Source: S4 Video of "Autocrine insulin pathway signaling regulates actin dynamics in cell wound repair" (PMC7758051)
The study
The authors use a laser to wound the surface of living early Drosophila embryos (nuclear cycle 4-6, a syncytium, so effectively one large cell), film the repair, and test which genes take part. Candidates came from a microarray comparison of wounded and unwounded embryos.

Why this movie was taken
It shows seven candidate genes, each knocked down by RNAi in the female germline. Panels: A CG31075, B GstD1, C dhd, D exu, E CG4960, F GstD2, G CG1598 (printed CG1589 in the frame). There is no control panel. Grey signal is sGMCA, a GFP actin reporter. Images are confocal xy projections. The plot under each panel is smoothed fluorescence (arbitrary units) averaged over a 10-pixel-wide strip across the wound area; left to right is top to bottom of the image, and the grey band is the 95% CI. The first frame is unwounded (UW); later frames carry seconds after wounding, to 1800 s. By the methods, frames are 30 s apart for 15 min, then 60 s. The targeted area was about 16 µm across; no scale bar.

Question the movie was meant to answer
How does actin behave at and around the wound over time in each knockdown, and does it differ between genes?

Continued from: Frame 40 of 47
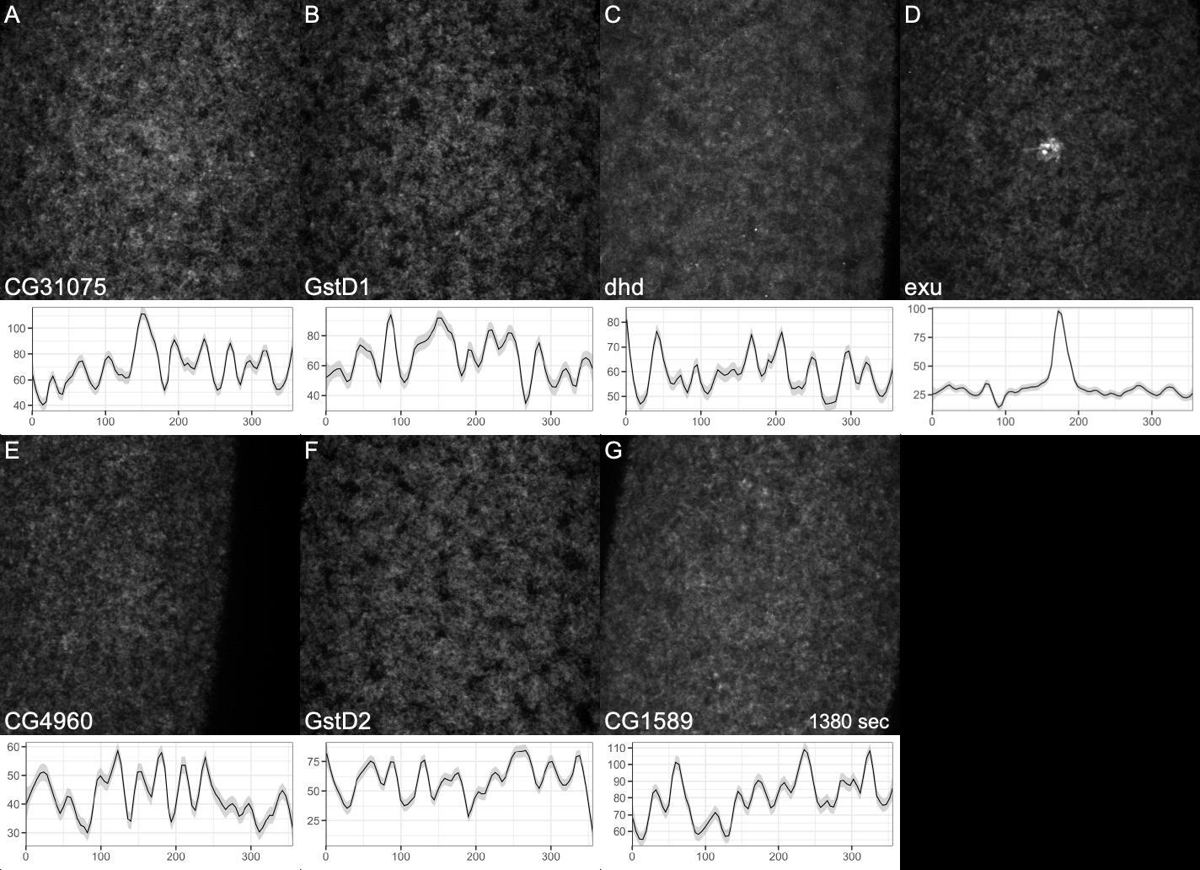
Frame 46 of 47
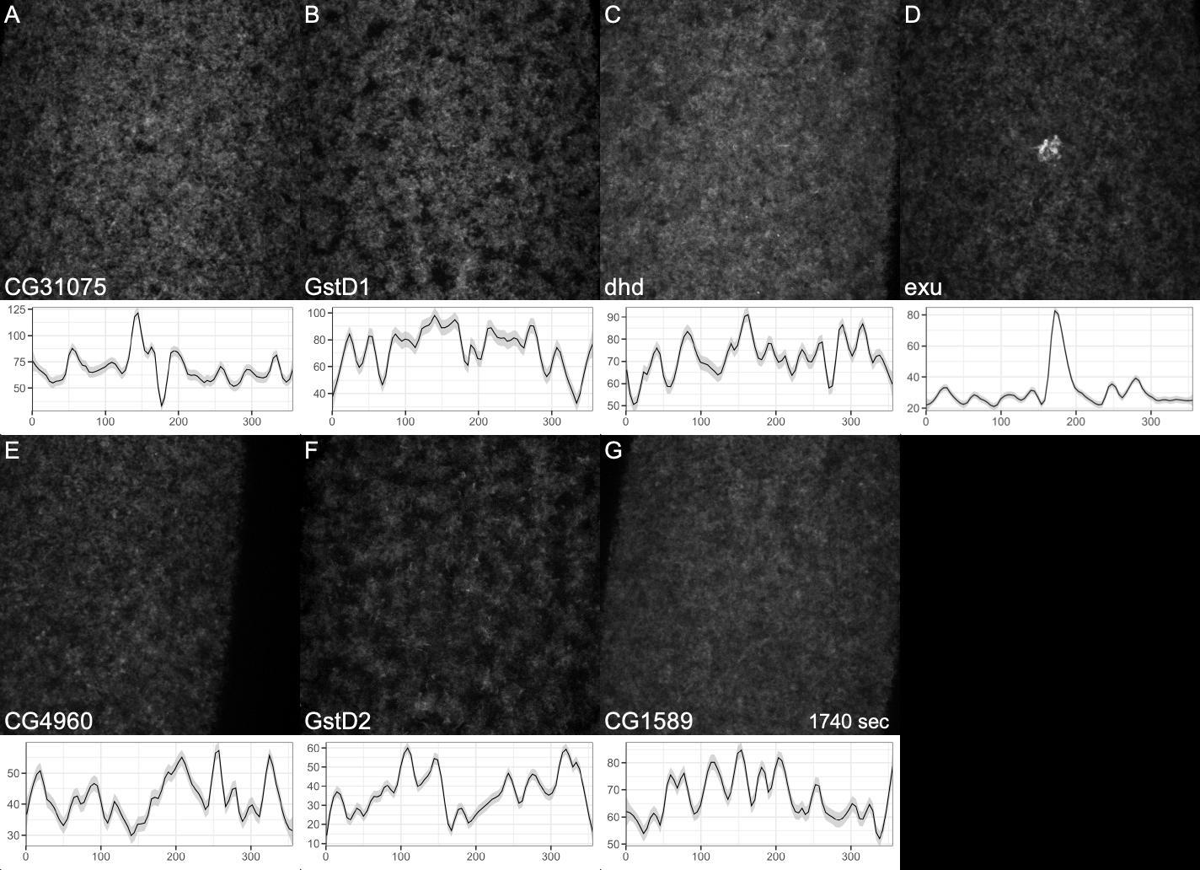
Cortical actin keeps remodelling across whole embryos, while exu still retains closure actin at the wound. Its cluster loses the side fibre and eases from about 98 to 83 units, mostly after 1680 s, yet stays over three times nearby cortex, suggesting persistent filaments or slow clearance.

GstD2's cortex brightens until about 1440–1500 s, then breaks into dim patches again, about 600 s after its earlier dimming. The first six nuclear cycles are known to take less than ten minutes each (PMC3616919), so the recurrence favours cell-cycle remodelling, though focal drift remains possible. GstD1's cortex opens larger gaps across the whole embryo, but without dimming. The dhd cortex regains signal and speckles, so its dimming was also reversible. CG1598 brightens broadly around the old wound at about 1500–1560 s, then dims without rebuilding a ring.

CG31075's actin-poor spot at the wound centre deepens and widens again after nearly blending into the mesh, its profile dip returning from 1440 s onward at about 22–35 units. The new cortex there is probably patchy or unstable, although sGMCA cannot show whether membrane is missing.

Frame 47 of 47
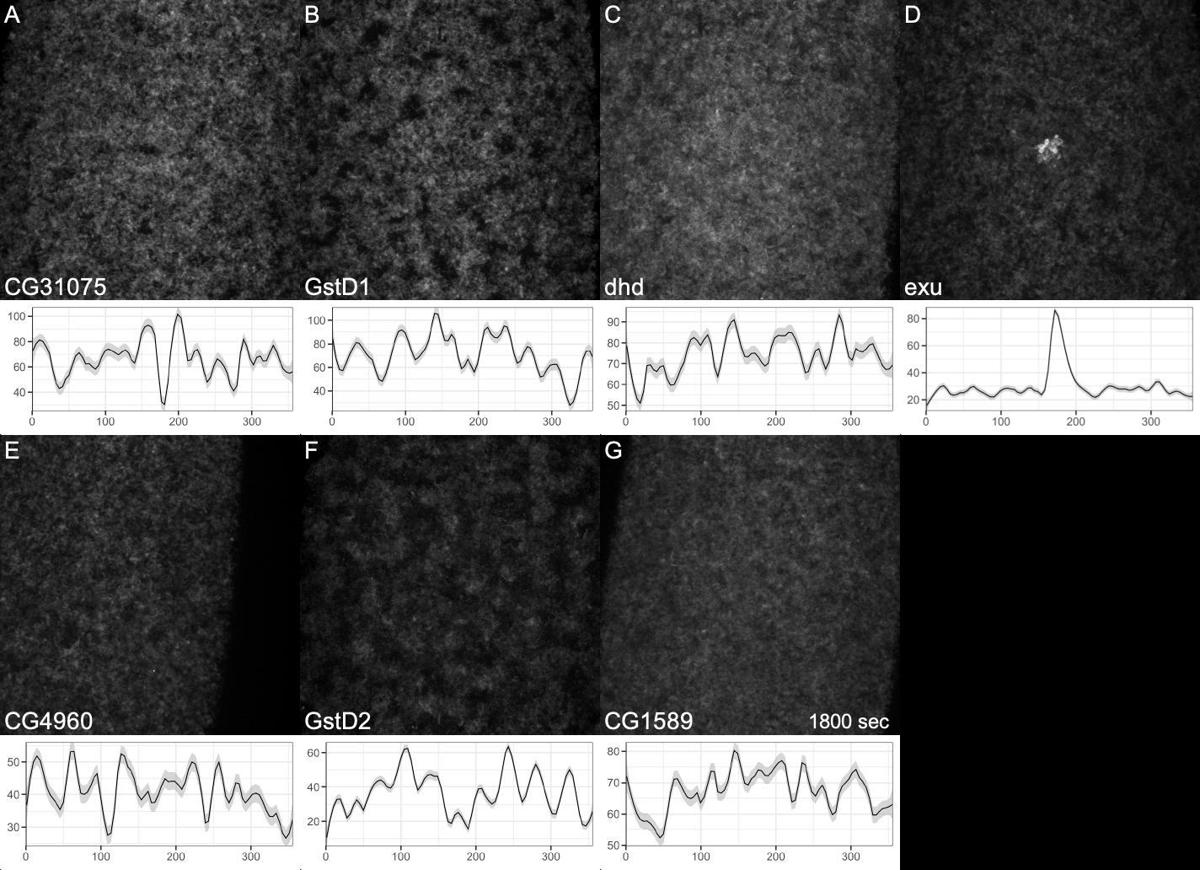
The seven embryos show no new repair step in this last minute; their cortical actin mesh keeps fluctuating with the wounds essentially covered. The exu embryo still holds its cluster at about 86 units, over three times nearby cortex and no lower than a minute ago, so the slight easing before this is not clearly continuing clearance. Its filaments are either long-lived or steadily renewed.

CG31075 keeps its narrow actin-poor spot at the old wound centre, dipping to about 30 units. Because that site has been poor in actin for most of the repair, a lasting local defect is likely, although similar gaps now occur elsewhere in its mesh. The cortices of GstD1 and GstD2 are both gapped everywhere, with GstD2 also dim, and the other embryos show only ordinary variation.

Overall, early compact rings, delayed rings and nearly ringless replacement all led to largely restored cortex, differing in timing and in actin clearance. With one embryo per knockdown and no control panel, these remain candidate phenotypes.

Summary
A syncytial embryo is one giant cell, so a laser hole must be sealed and its actin cortex rebuilt without help from neighbouring cells. All seven knockdowns began with an intact actin mesh and lost it locally at wounding. By 60 s, exu, CG4960 and CG1598 had formed compact actin rings, which contracted into dense clusters by about 300–420 s. The exu and CG4960 wounds recoiled only until about 30 s; CG31075, GstD1, dhd and GstD2 widened until 60 s. CG31075, GstD1 and GstD2 formed rings by 120–150 s, while dhd made only a broken rim. From about 180 s, these four gained interior actin that was mostly lost by 270–420 s. GstD2 was nearly covered by 420 s, GstD1's gap was lost by 960 s and dhd was covered by 900 s. CG31075 kept a tiny actin-poor spot at the wound centre, which almost blended into the mesh by 1380 s and then deepened again. CG1598 cleared its cluster by 1380 s and CG4960 by about 1560 s; exu did not. The GstD1 and GstD2 cortices later opened gaps across the whole embryo. Contraction probably used myosin II and new actin assembly, neither of which was directly visible.

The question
The movie answers this partly. Actin behaviour clearly differs among the seven embryos. Frames 4–6 separate early rings (exu, CG4960, CG1598) from delayed or poor ones. Frames 8–16 show transient infilling in the slow group and CG1598's spiky cluster. Frames 12–32 show dhd closing without a sustained ring. Frames 32–47 show CG4960 and CG1598 losing their excess actin while exu keeps about three times nearby cortex, and CG31075's central defect. The movie has no control, but the control embryo in S3 Video of the same study widened by about a quarter, had a ring by 60 s, closed it to a solid disc by 240 s and matched nearby cortex by 1800 s. Beside it, CG4960 looks closest to normal, the four slow embryos look delayed, and exu looks slow to clear. With one embryo per gene, initial damage, focus and cell-cycle stage may still explain some differences.

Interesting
1. Actin fills the slow wounds, then vanishes (180–420 s), and CG31075 refills a second time. Cortical assembly may start before membrane or anchoring proteins can hold it. I am fairly sure of the signal change, less of its cause, since focus could contribute. Image z-stacks with membrane and actin-nucleator markers.

2. The dhd embryo covers its wound by 900 s without a sustained ring, so slow cortical replacement may substitute for contraction. Dhd is a maternal thioredoxin (PMC7924233), so redox control of ring assembly is possible. I am confident of the sequence, not of the gene link. Repeat with controls, myosin imaging, and rescue with wild-type or redox-dead Dhd.

3. The exu cluster persists to 1800 s, so closing and clearing the actin may be separable steps. A later review by the same group describes a persistent actomyosin ring after Exu knockdown and suggests that Exu-regulated mRNAs are translated at wounds (PMC9497110). A missing local disassembly factor is my guess. Photobleaching the cluster would separate stable from renewed filaments, and replicates with rescue would test the gene link.

